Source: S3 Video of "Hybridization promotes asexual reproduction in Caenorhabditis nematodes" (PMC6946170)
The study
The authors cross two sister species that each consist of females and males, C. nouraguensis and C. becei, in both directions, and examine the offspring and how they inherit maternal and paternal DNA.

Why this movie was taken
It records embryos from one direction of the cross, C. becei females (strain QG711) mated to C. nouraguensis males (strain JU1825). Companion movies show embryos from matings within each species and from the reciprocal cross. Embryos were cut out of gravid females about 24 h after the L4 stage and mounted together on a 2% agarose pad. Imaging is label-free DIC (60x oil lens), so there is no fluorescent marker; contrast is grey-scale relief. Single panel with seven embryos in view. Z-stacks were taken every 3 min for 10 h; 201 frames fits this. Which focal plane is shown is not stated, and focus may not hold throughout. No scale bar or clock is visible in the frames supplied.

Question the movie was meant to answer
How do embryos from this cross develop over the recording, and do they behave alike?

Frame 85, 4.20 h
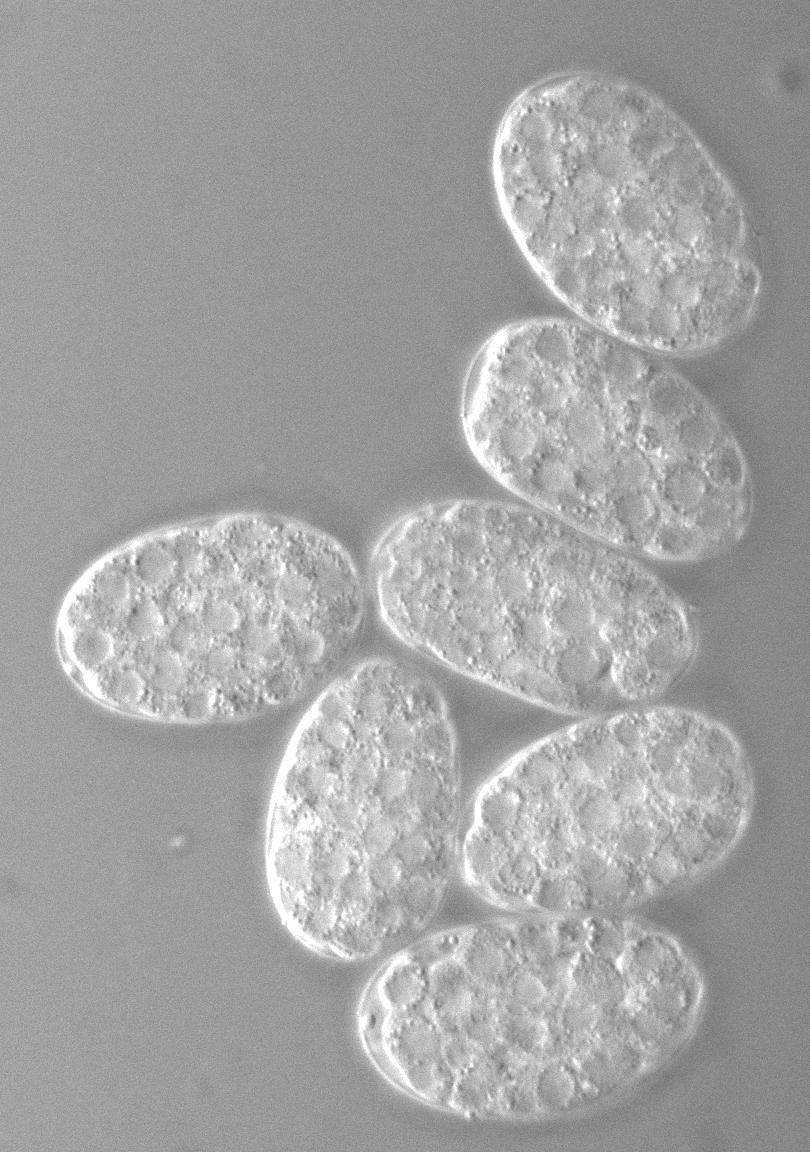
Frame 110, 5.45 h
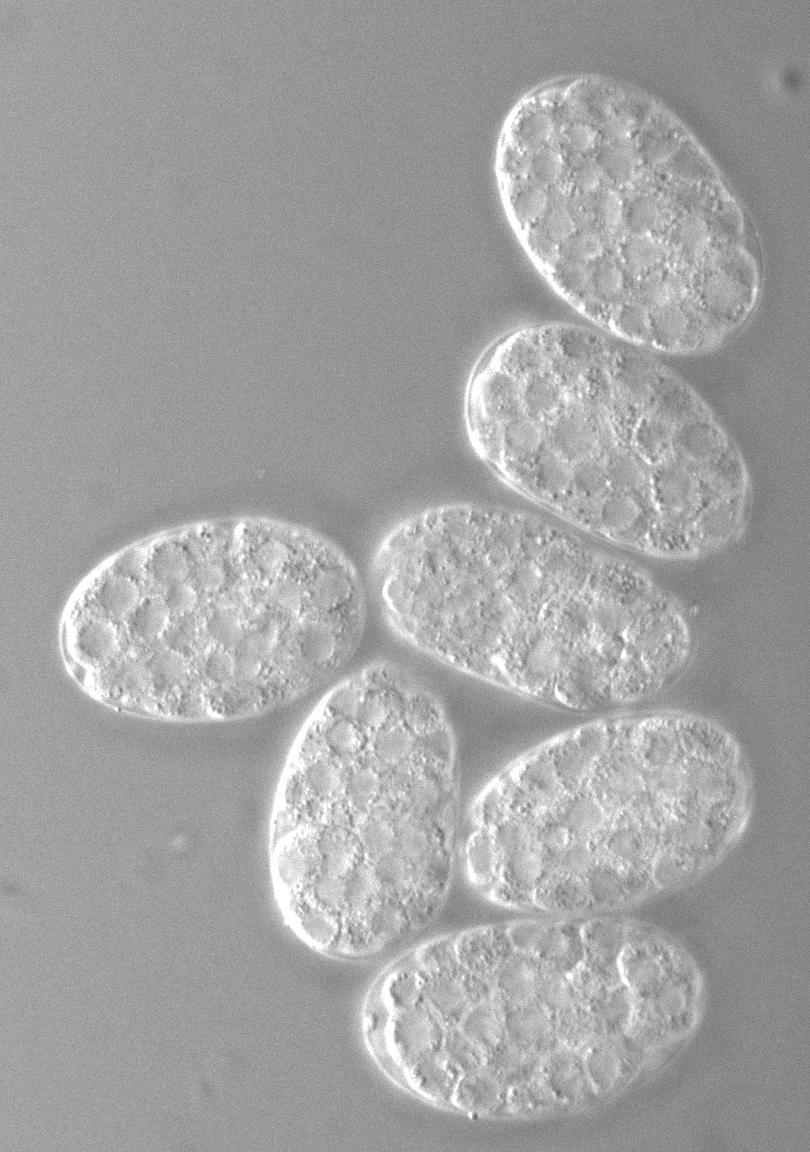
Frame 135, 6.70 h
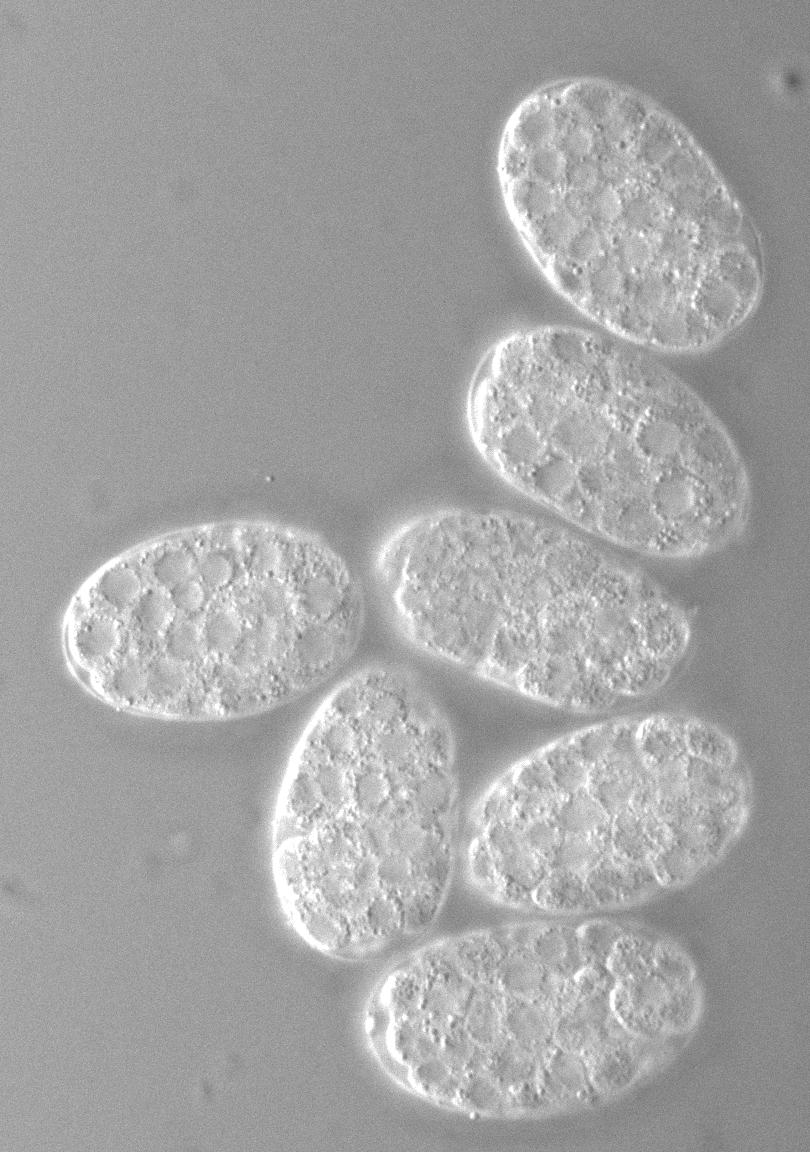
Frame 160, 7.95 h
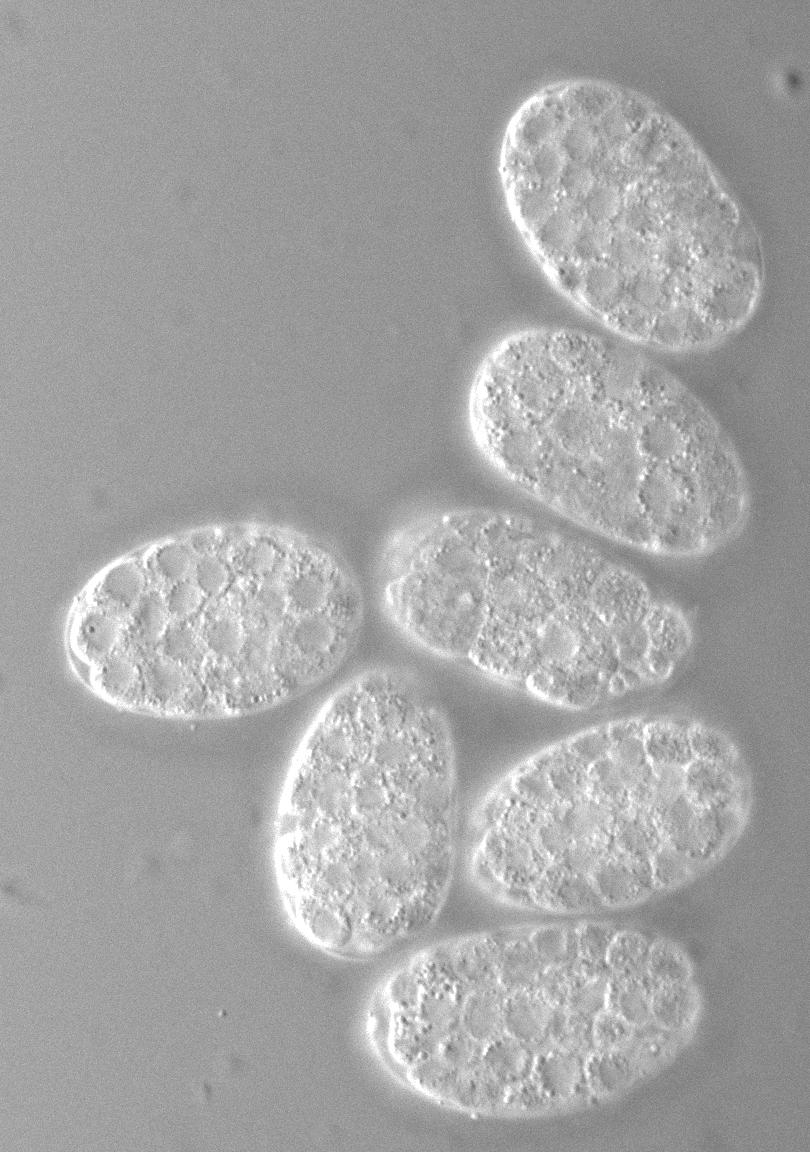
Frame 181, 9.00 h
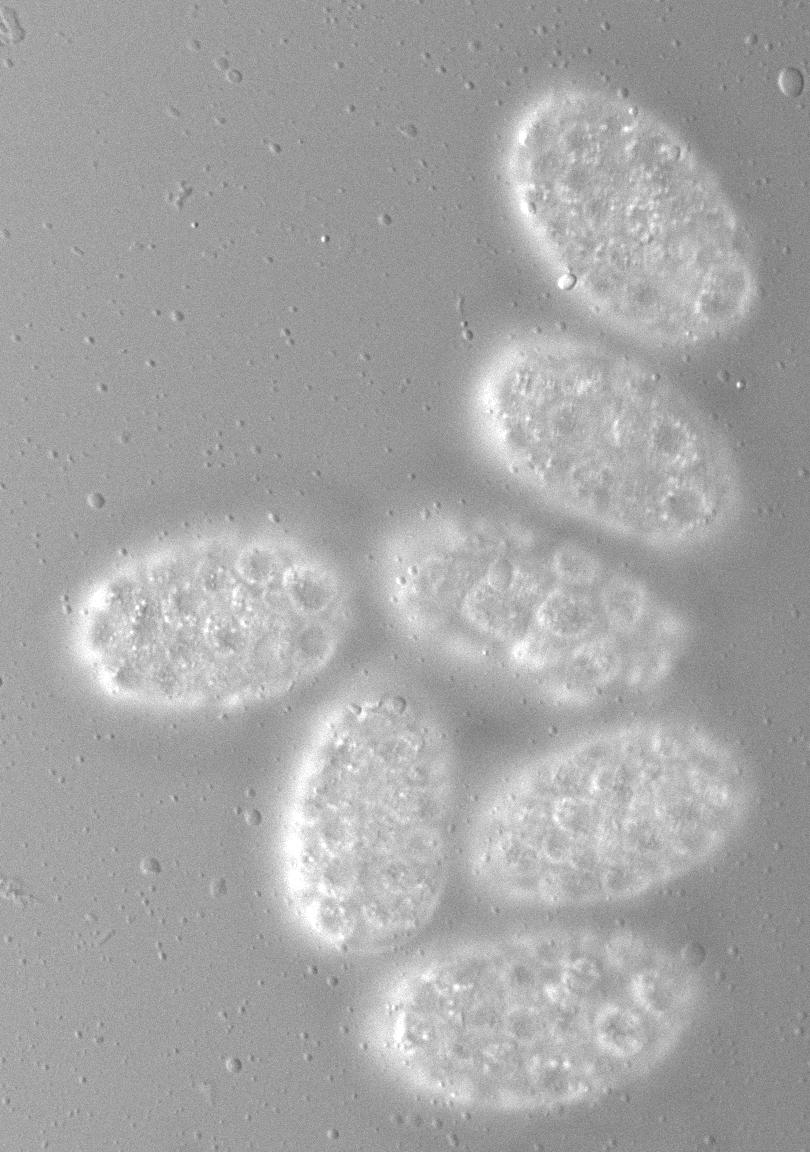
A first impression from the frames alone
One arrested hybrid splits into two sharply bounded territories of different texture. Seen: by about 5.40-5.70 h the left part becomes fine-grained with few distinct nuclei, while the right keeps coarse granules and large smooth nuclei. A border crosses the body by about 7.40 h and stays through 8.00-8.25 h; coarse cells then round up individually beside it. The other six embryos show no comparable split. Small pale cells already lined the left end by about 4.20 h. Inference: one lineage group may have kept dividing, received less yolk or begun a fate program while the rest stalled. That would make the arrest lineage-dependent, or mosaic if cells inherited different chromosome sets. Local cell decline is the main alternative.

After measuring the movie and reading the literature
One hybrid embryo split into unlike halves
In one of seven hybrid worm embryos, said to stop dividing at about 32 cells, one end came to look finely textured and filled with small cells while the other kept large grainy cells with a sharp border between them; whether the small cells came from extra divisions was not shown.

What could not be tested comes first. No cell count, no followed mitosis and no lineage identity were obtained, because only one focal plane is supplied. The claim therefore rests on appearance in 1 of 7 embryos.

Embryos of this cross are reported to divide to about 32 cells, then stop and die. The middle embryo looks different from its six neighbours. From frame 115-120 a border separates a fine-textured left part from a right part of large granular cells; it is sharp at frames 145-165. The first reader's description is right, but the difference begins earlier. From 3.05 to 4.6 h small cells bulge along the left margin and small nuclei lie in the left half, while the right keeps nuclei about 30-40 px across.

Measurements support this unevenly. The left/right ratio of smooth-disc radius is 0.54-0.77 at frames 80-140, against about 0.78-1.41 in the other six. But the left discs sit at the finder's size floor, the finder was not validated, and the ratio was near 1 at frames 50 and 70. Left/right granule contrast falls to 0.73, yet embryo B reaches 1.45 in its own direction, and M recovers to 1.00 by frame 170. The left half changes fastest of 14 half-embryos at frames 60-100, but only by 0.02 over B at 80-100, and B is higher later without a split. Texture length was unstable.

Defocus is not a sufficient account: at frames 125-140 the finest-to-middle detail ratio is similar on both sides, falling at the left tip only later. Local death is possible; right-hand cells round up and shed bodies at frames 150-178, after the size difference appears.

The best account, inferred, is that cells at one end divided further than those at the other (about 0.55). Since anterior AB cells are normally smaller and more numerous than gut and posterior cells (established knowledge), a slightly leakier arrest laid over normal asymmetry may explain everything. A truly lineage-dependent block is less secure (about 0.25), although P-lineage cells do delay more than AB under replication stress in C. elegans. Unequal chromosomes are untested.

One S4 embryo, from the reciprocal cross, has a partly similar zone by eye; normal embryos show none in overview. I found no mention of it in the source passages or figures opened. Lineage tracing in the original z-stacks would decide.

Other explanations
These overlap, so their chances do not sum to 1. (1) A slightly leakier or later-stage embryo: AB descendants are normally smaller and more numerous than gut and posterior cells (established knowledge), so normal asymmetry plus a late arrest would suffice. About 0.4; starting cell number was not counted. (2) Local death or decline: right cells round up and shed bodies at frames 150-178, after the size difference; no death marker. About 0.2 as the main cause. (3) Focus, tilt or a shift of the plane through a solid embryo: the left rim blurs late, and cells moving through one plane can look like new cells. Against: crisp border and similar fine/mid ratio at 125-140. About 0.15. (4) Membrane loss or fusion at the left, where nuclei are hard to see at frames 140-165: about 0.1. (5) Different chromosome sets across the border: no marker, untested; about 0.05.

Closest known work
Nearest opened: PMC6946170 (passages): the same movie, described as one uniform arrest near 32 cells; mosaics only in the reciprocal cross. Left as new: one of seven embryos looks split into small-cell and large-cell ends. PMC5058509 (opened passages): C. elegans P lineage delays more than AB under replication stress; same idea of lineage-dependent cell-cycle response, but a transient early delay in one species, no hybrids. PMC5345712 (opened passages): embryonic death between C. nouraguensis strains; no cell-level account in what I read. PMC12132450 (opened passages): C. becei genome; nothing on these embryos in what I read. PMC3217020 (abstract only): Xenopus hybrids and cybrids that arrest. PMC12341892 (abstract only): other Caenorhabditis hybrids.

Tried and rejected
Watershed segmentation failed on misplaced seeds, replaced by fitted ellipses with drift correction. High-gain view saturated. Texture contrast as proof that M is unique: rejected, B varies more. Coarse/mid length as cell-size proxy: unstable. Disc finder as a nucleus count: rejected, left values at its floor and no validation. Frame-to-frame change as a sign of division: not specific, B is as high without a split. Not run: hand count, mitosis tracking, texture measurement in S4 and a normal-embryo control for the disc finder. No paper found on split arrest in Caenorhabditis hybrids in the searches run.

